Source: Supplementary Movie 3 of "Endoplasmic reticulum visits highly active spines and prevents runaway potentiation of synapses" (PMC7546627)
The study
The authors film the endoplasmic reticulum (ER) in dendrites of CA1 pyramidal neurons in cultured slices of rat hippocampus. They ask how ER moves in and out of dendritic spines, what drives this, and whether it matters for synapses.

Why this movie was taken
It compares ER in a control neuron with ER in a neuron expressing MyoV DN, a dominant-negative myosin Va tail construct made to interfere with myosin V cargo transport. Top panel: dendritic branch of a control neuron (ER-EGFP, tdimer2 and mCerulean). Bottom panel: dendritic branch of another neuron (ER-EGFP, tdimer2 and MyoV DN; labelled DNMyoVa). Green is ER-EGFP, which marks the ER lumen; the red cytoplasmic filler tdimer2 is not visible in the frames supplied, so a spine without ER would not be seen. Two-photon time lapse; the study took z-stacks every 10 min at 37 °C and used maximum projections. The printed clock runs from 0 to 100 min. Scale bar 2 µm.

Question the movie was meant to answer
Does interfering with myosin V change the presence or movement of ER in dendritic spines, compared with control?

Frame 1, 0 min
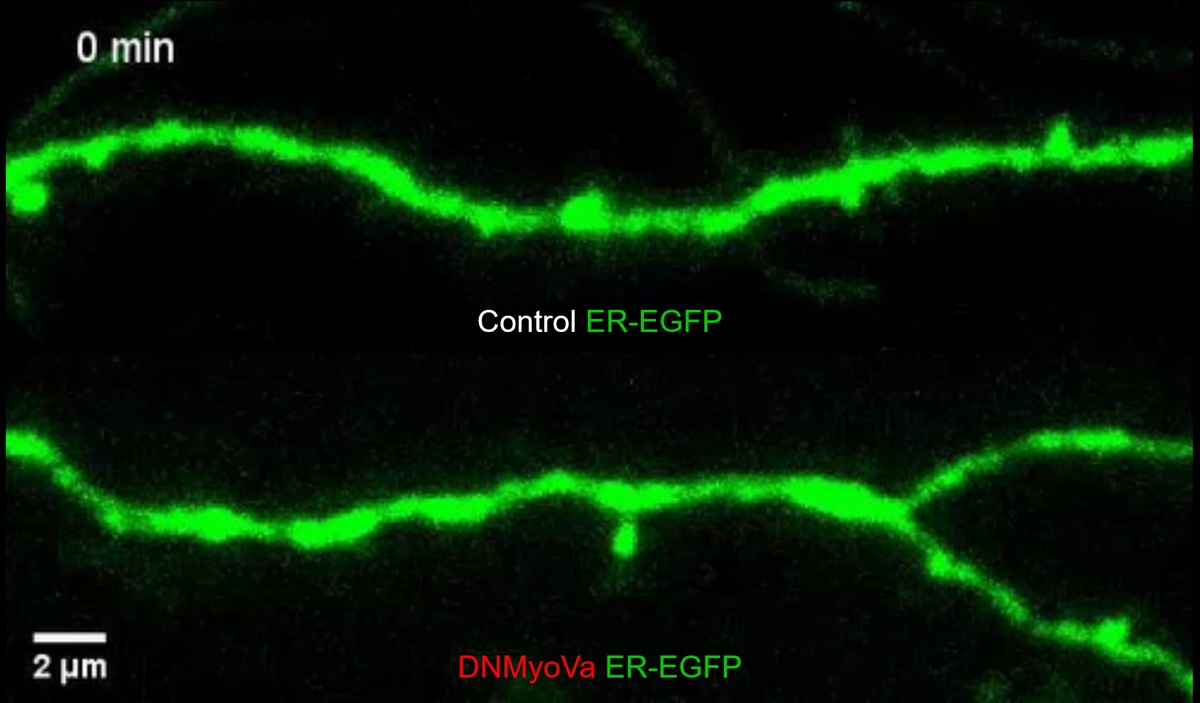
In each dendrite the ER runs as one continuous membrane network along the shaft, filled here by lumenal ER-EGFP. It works as a calcium store and as a site of lipid and protein synthesis. Most hippocampal spines, the small actin-rich protrusions that carry excitatory synapses, contain no ER at a given moment, while a subset holds a spine apparatus (PMC6737913). In another control dendrite of this study, where the filler is shown, many spines likewise lack ER. In cerebellar Purkinje cells, myosin Va is needed to target ER into spines, and an overexpressed myosin Va tail blocks this by competing with the whole motor for cargo (PMC6737913). This experiment asks whether hippocampal spines rely on the same motor.

At the start, ER fills both shafts without visible gaps, so the construct has not stripped ER from the dendrite itself. The control ER sends several short projections off the shaft, including a round bulb near one end, a pointed one and a fainter, thinner one, probably ER in spines. The MyoV DN neuron has fewer: one clear bulb joined to the shaft by a narrow neck, before the branch point, and a bump on one daughter branch. ER can therefore still occupy a spine-like protrusion here, perhaps having entered before the construct acted. Without the filler, empty spines cannot be counted, and one time point says nothing about turnover.

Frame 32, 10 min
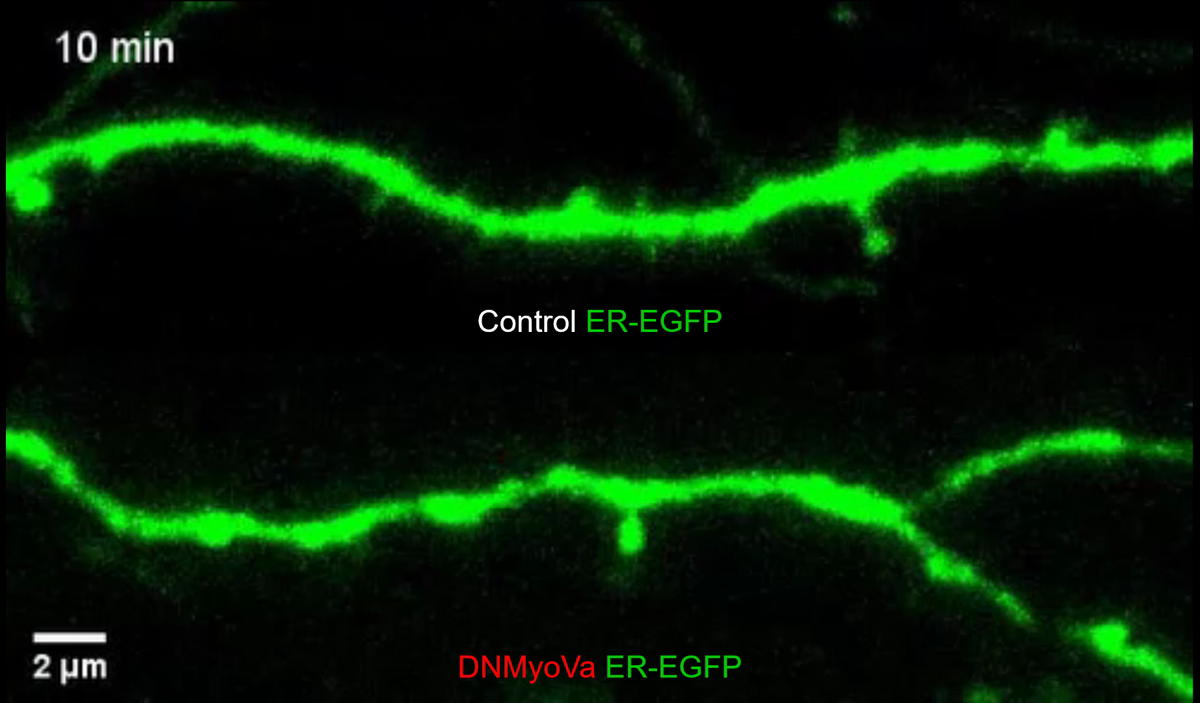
In the control neuron, ER has pushed out of the shaft into what is almost certainly a spine. Where only a short stub stood at 0 min, a thin ER neck now ends in a small bulb roughly 1.5 µm out, still joined to the shaft. ER extended from an existing foothold fits a tubule being pulled along spine actin, with myosin V a candidate motor, though growth of the whole spine cannot be excluded without the filler. Ten-minute sampling means the entry itself could have taken far less time.

Shaft ER also rearranges: the control's mid-shaft swelling flattens into a more even strand, leaving a small bump. In the MyoV DN neuron, the necked bulb persists and no clear new projection appears, so its ER is retained at least this long. ER signal thins near the branch point and almost breaks in one daughter branch, probably local redistribution or a focus shift rather than true fragmentation. One entry is too few to attribute the difference to the motor.

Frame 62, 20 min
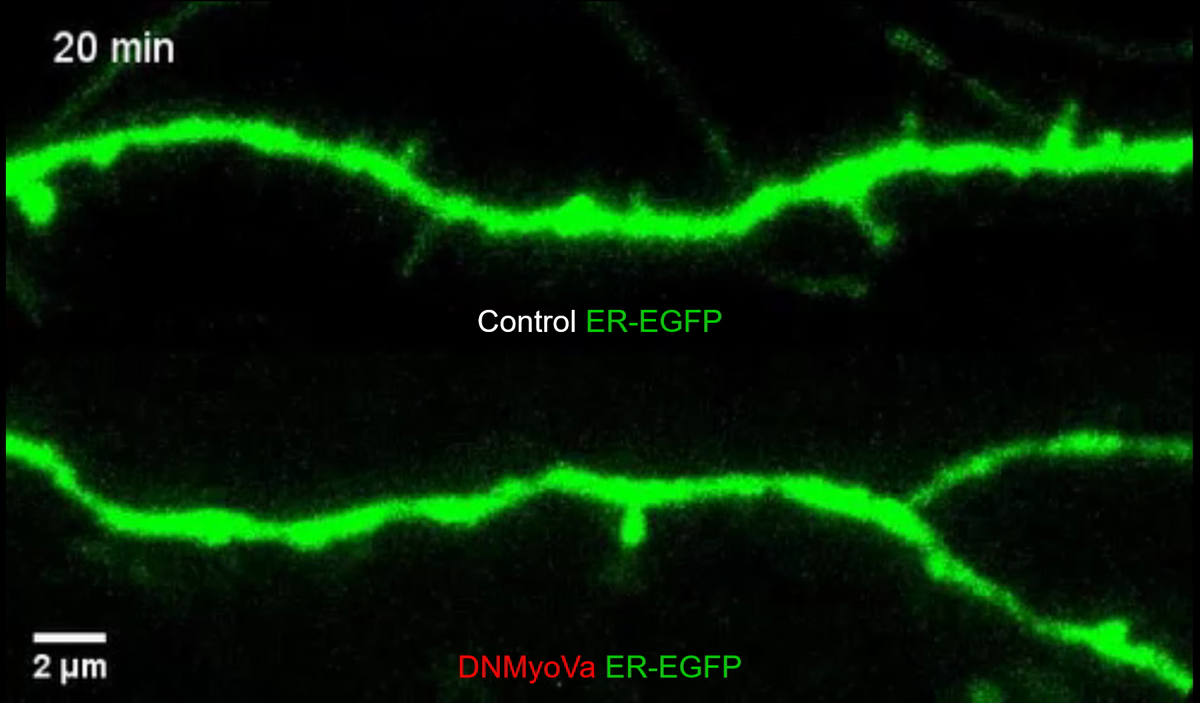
In the control neuron, ER is exploring several sites along the shaft at once, extending at some while thinning at another. Faint, thin ER strands now leave opposite sides of the shaft's descending stretch, the lower one reaching about 1.5 µm. A short strand has also risen from the upper side of the rising stretch, about 1.5 µm beyond a fainter strand that has dropped out. Toward the far end, a short stub has lengthened into a pointed projection with a small new bump beside it. Meanwhile the ER that formed a bulb at 10 min still reaches almost as far, but its tip is smaller and dimmer, so the head has probably lost ER volume before the tubule itself has withdrawn. This fits tubules being pulled out along actin and losing or gaining lumen once inside, though spine movement could contribute.

In the MyoV DN neuron, the necked bulb persists, now sitting about 0.3 µm nearer the shaft with a fuller neck, and no clear new projection forms. Its ER is therefore not frozen in place. ER is also mobile within the shaft: the near-break in the daughter branch has refilled, which supports redistribution or focus change over fragmentation. The contrast now rests on several sites, but still on one dendrite per condition.

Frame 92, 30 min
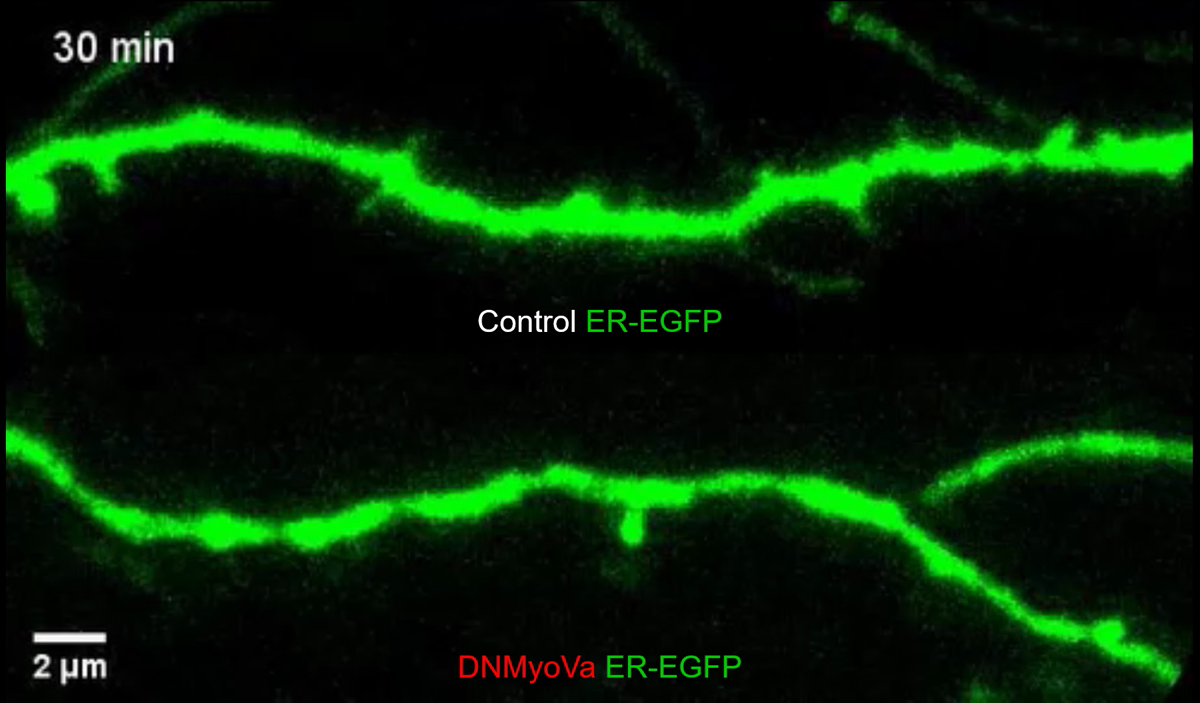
In the control neuron, ER withdraws from some probable spines while advancing into others, so its visits look independently timed. A projection that still ended in a small bulb at 20 min has shrunk to a short stub. The long strand below the descending stretch has gone, and a shorter one now leaves the same side about 1.5 µm away along the shaft, so this is probably a neighbouring spine rather than the same ER shortening. Near the opposite end, a low bump has become a necked projection about 1 µm long. Opposite changes along one dendrite argue for local control and against a focus shift alone. Actin-based pulling could drive the advance, while membrane tension or lost anchorage may allow withdrawal; neither force is visible here.

In the MyoV DN neuron, the same bulb persists, with no clear new entry. Because this ER was already in place when recording began, its persistence cannot show whether holding ER there needs the motor. Shaft ER thins in places in both neurons, and signal is nearly lost where the upper daughter branch joins, perhaps partly from focus, so shaft remodelling continues despite the construct.

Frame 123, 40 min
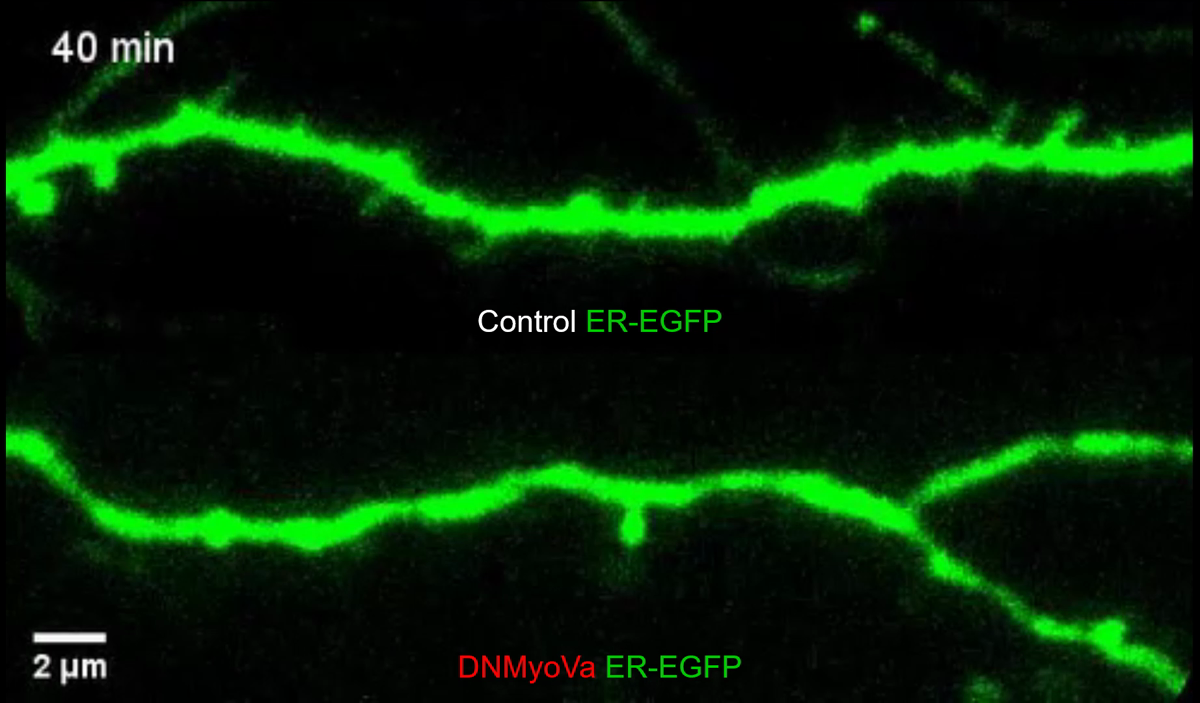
In the control neuron, ER keeps starting new excursions while others end or hold. A thin ER strand just over 1 µm long now rises from the crest of the shaft, where none was clear at 30 min, and a fainter one leaves the lower side just beyond the descending stretch. Near the far end, the broad pointed projection has become a longer, thin strand with a slightly fuller tip, and a second thin strand has appeared beside it, although a faint neurite crossing there could contribute. Meanwhile, the tip beneath the shaft's rising stretch has pulled back. The necked projection near the opposite end and the short strand below the descending stretch both remain from 30 min. This fits tubules probing individual spines, probably drawn along actin, with some visits outlasting one sampling interval and others not.

In the MyoV DN neuron, the necked bulb holds its position and no new projection is clear. Signal has returned at the junction with the upper daughter branch while thinning farther along it, so shaft ER probably still redistributes, though focus may contribute. The deficit therefore looks more specific to side protrusions than to ER movement generally.

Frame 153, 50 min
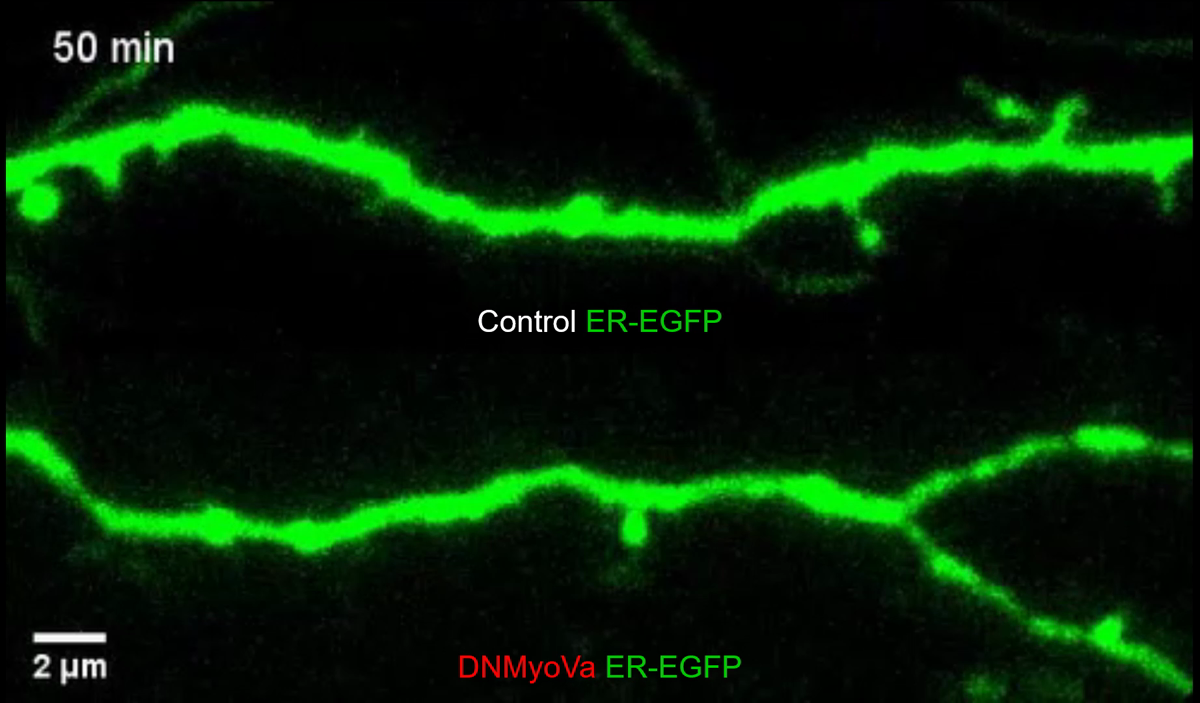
In the control neuron, ER enters new sites while several of the strands seen at 40 min disappear. The strand at the crest and the one just beyond the descending stretch were present at a single time point, so each of those visits lasted under about 20 min. Others last longer: a faint strand below the descending stretch is shorter but still there after 20 min, and so is the projection near one end. Beneath the shaft's rising stretch, where a tip had just pulled back, ER now forms a bright bulb just over 1 µm out on a very thin neck. That suggests a probable spine can be revisited, its ER lumen widening in the head after the tubule passes the neck. Another thin projection, about 1 µm long, leaves the underside near the far end. A bright spot beside the persisting far-end projection could belong to the crossing neurite, so I would not count it as an entry.

In the MyoV DN neuron, the same bulb remains and no new projection is clear. Shaft ER gathers into a compact swelling along the upper daughter branch, consistent with continued redistribution. The control's repeated entries strengthen the contrast, but it is still one dendrite per condition.

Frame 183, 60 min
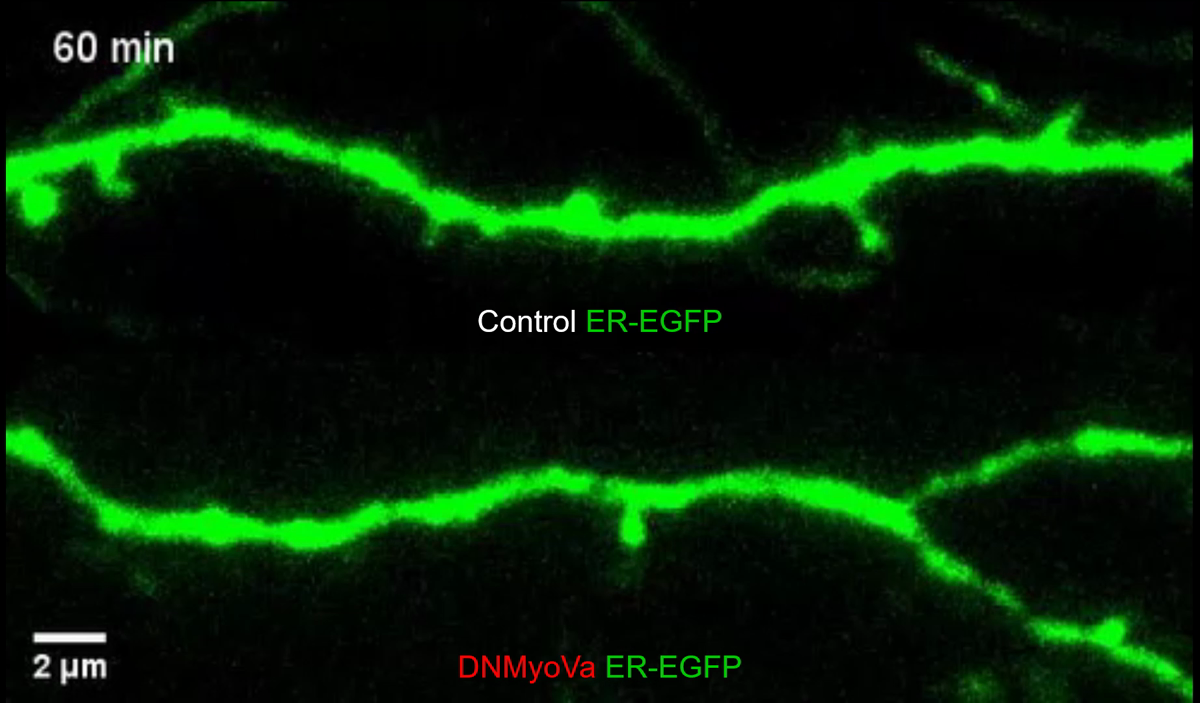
In the control neuron, ER now holds its place at some probable spines while still turning over at others, so visits differ in duration. The ER beneath the shaft's rising stretch remains over 1 µm out, but its round bulb has become a smaller tip on a thicker, better-filled neck. Lumen may have redistributed between head and neck, or the spine may have tilted. Below the descending stretch, the strand that had lasted since 30 min has withdrawn, and a short one has returned at the neighbouring place first entered at 20 min. ER also starts a faint new projection at the crest, to one side of the earlier strand. The stub near one end has gained a bent tip. The far-end underside strand has largely withdrawn, and the upper projection there has shortened to a point. The bright spot beside it now lies along a separate thin process, supporting its exclusion as an entry.

In the MyoV DN neuron, ER stays in the same necked bulb and makes no clear new entry. Shaft ER thins beside this bulb and in the daughter branches, probably through redistribution or focus. The missing entries fit a motor requirement for entry, whereas the bulb could simply be an anchored, long-resident ER.

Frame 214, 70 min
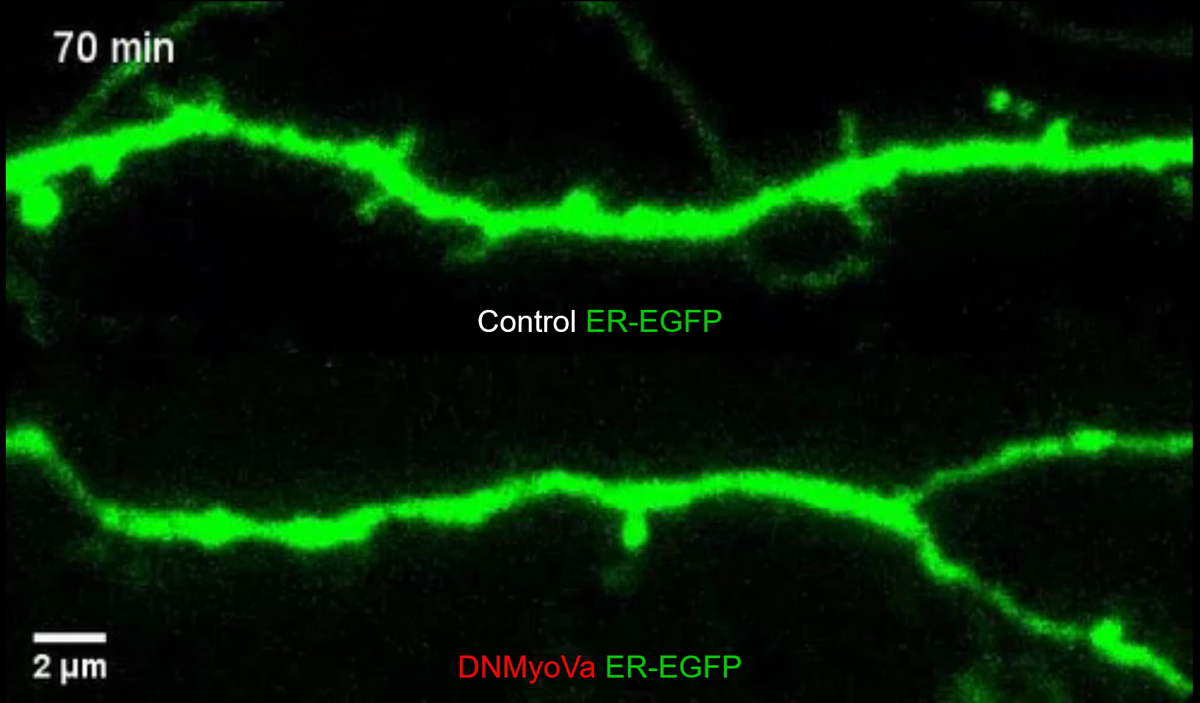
In the control neuron, ER makes its widest set of excursions so far, while withdrawing elsewhere. Short strands now leave both sides of the descending stretch, with another from the underside just beyond it. At the crest, ER rises again where a strand stood at 40 min, and a second projection extends beside it. A thin strand just over 1 µm long also rises from the shaft opposite the projection that had persisted beneath the rising stretch. That projection has lost its bright tip and shortened by about 0.5 µm to a faint strand, so its ER is partly withdrawing. The bent tip near the opposite end has also retracted to a stub, whereas the round bulb beside it stays filled. Brief and longer-lasting ER therefore coexist in this dendrite, consistent with repeated tubule pulling but anchorage at only some sites.

In the MyoV DN neuron, the necked bulb persists without a clear new entry. ER signal refills the shaft beside the bulb, so that thinning was reversible, while the lower daughter branch stays thin. Plentiful shaft ER makes a supply shortage an unlikely reason for the missing entries.

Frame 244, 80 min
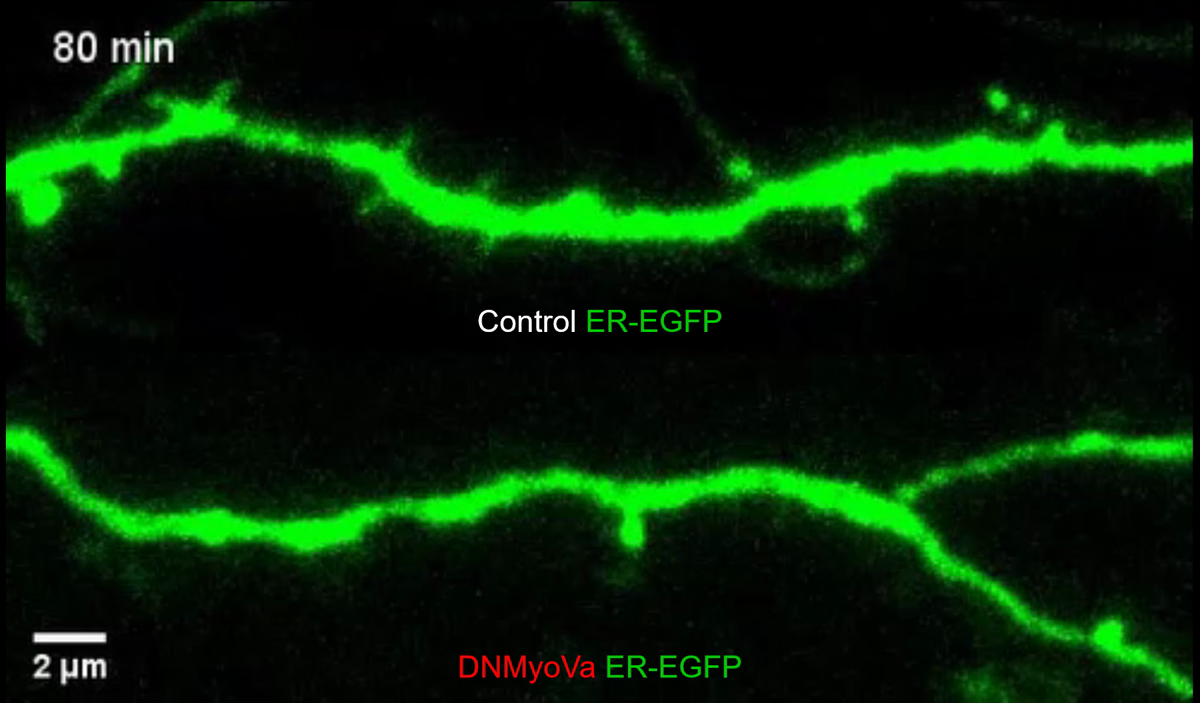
In the control neuron, some of the excursions seen at 70 min end or shrink, while others hold and ER refills one probable spine. The strand opposite the projection beneath the rising stretch is gone, and the one just beyond the descending stretch has shortened to a point. The strands on either side of the descending stretch are fainter but still present, so the retreat is not general. Beneath the rising stretch, ER again ends in a bright tip on a thin neck but sits no farther out than the faint strand did, so its lumen has probably refilled without the tubule advancing. At the crest both projections remain, one of them lengthening, so ER has stayed there for at least 10 min. A new spot above the shaft lies on the crossing neurite, so I would not count it. Shaft ER thins just past the crest, where a focus change could also contribute, and this looks like lengthwise redistribution rather than ER returning from retracted strands.

In the MyoV DN neuron, the necked bulb and the bump on the lower daughter branch persist without a clear new entry, while ER refills the lower daughter branch. Its side-protrusion ER thus looks stable, in contrast to the control's turnover.

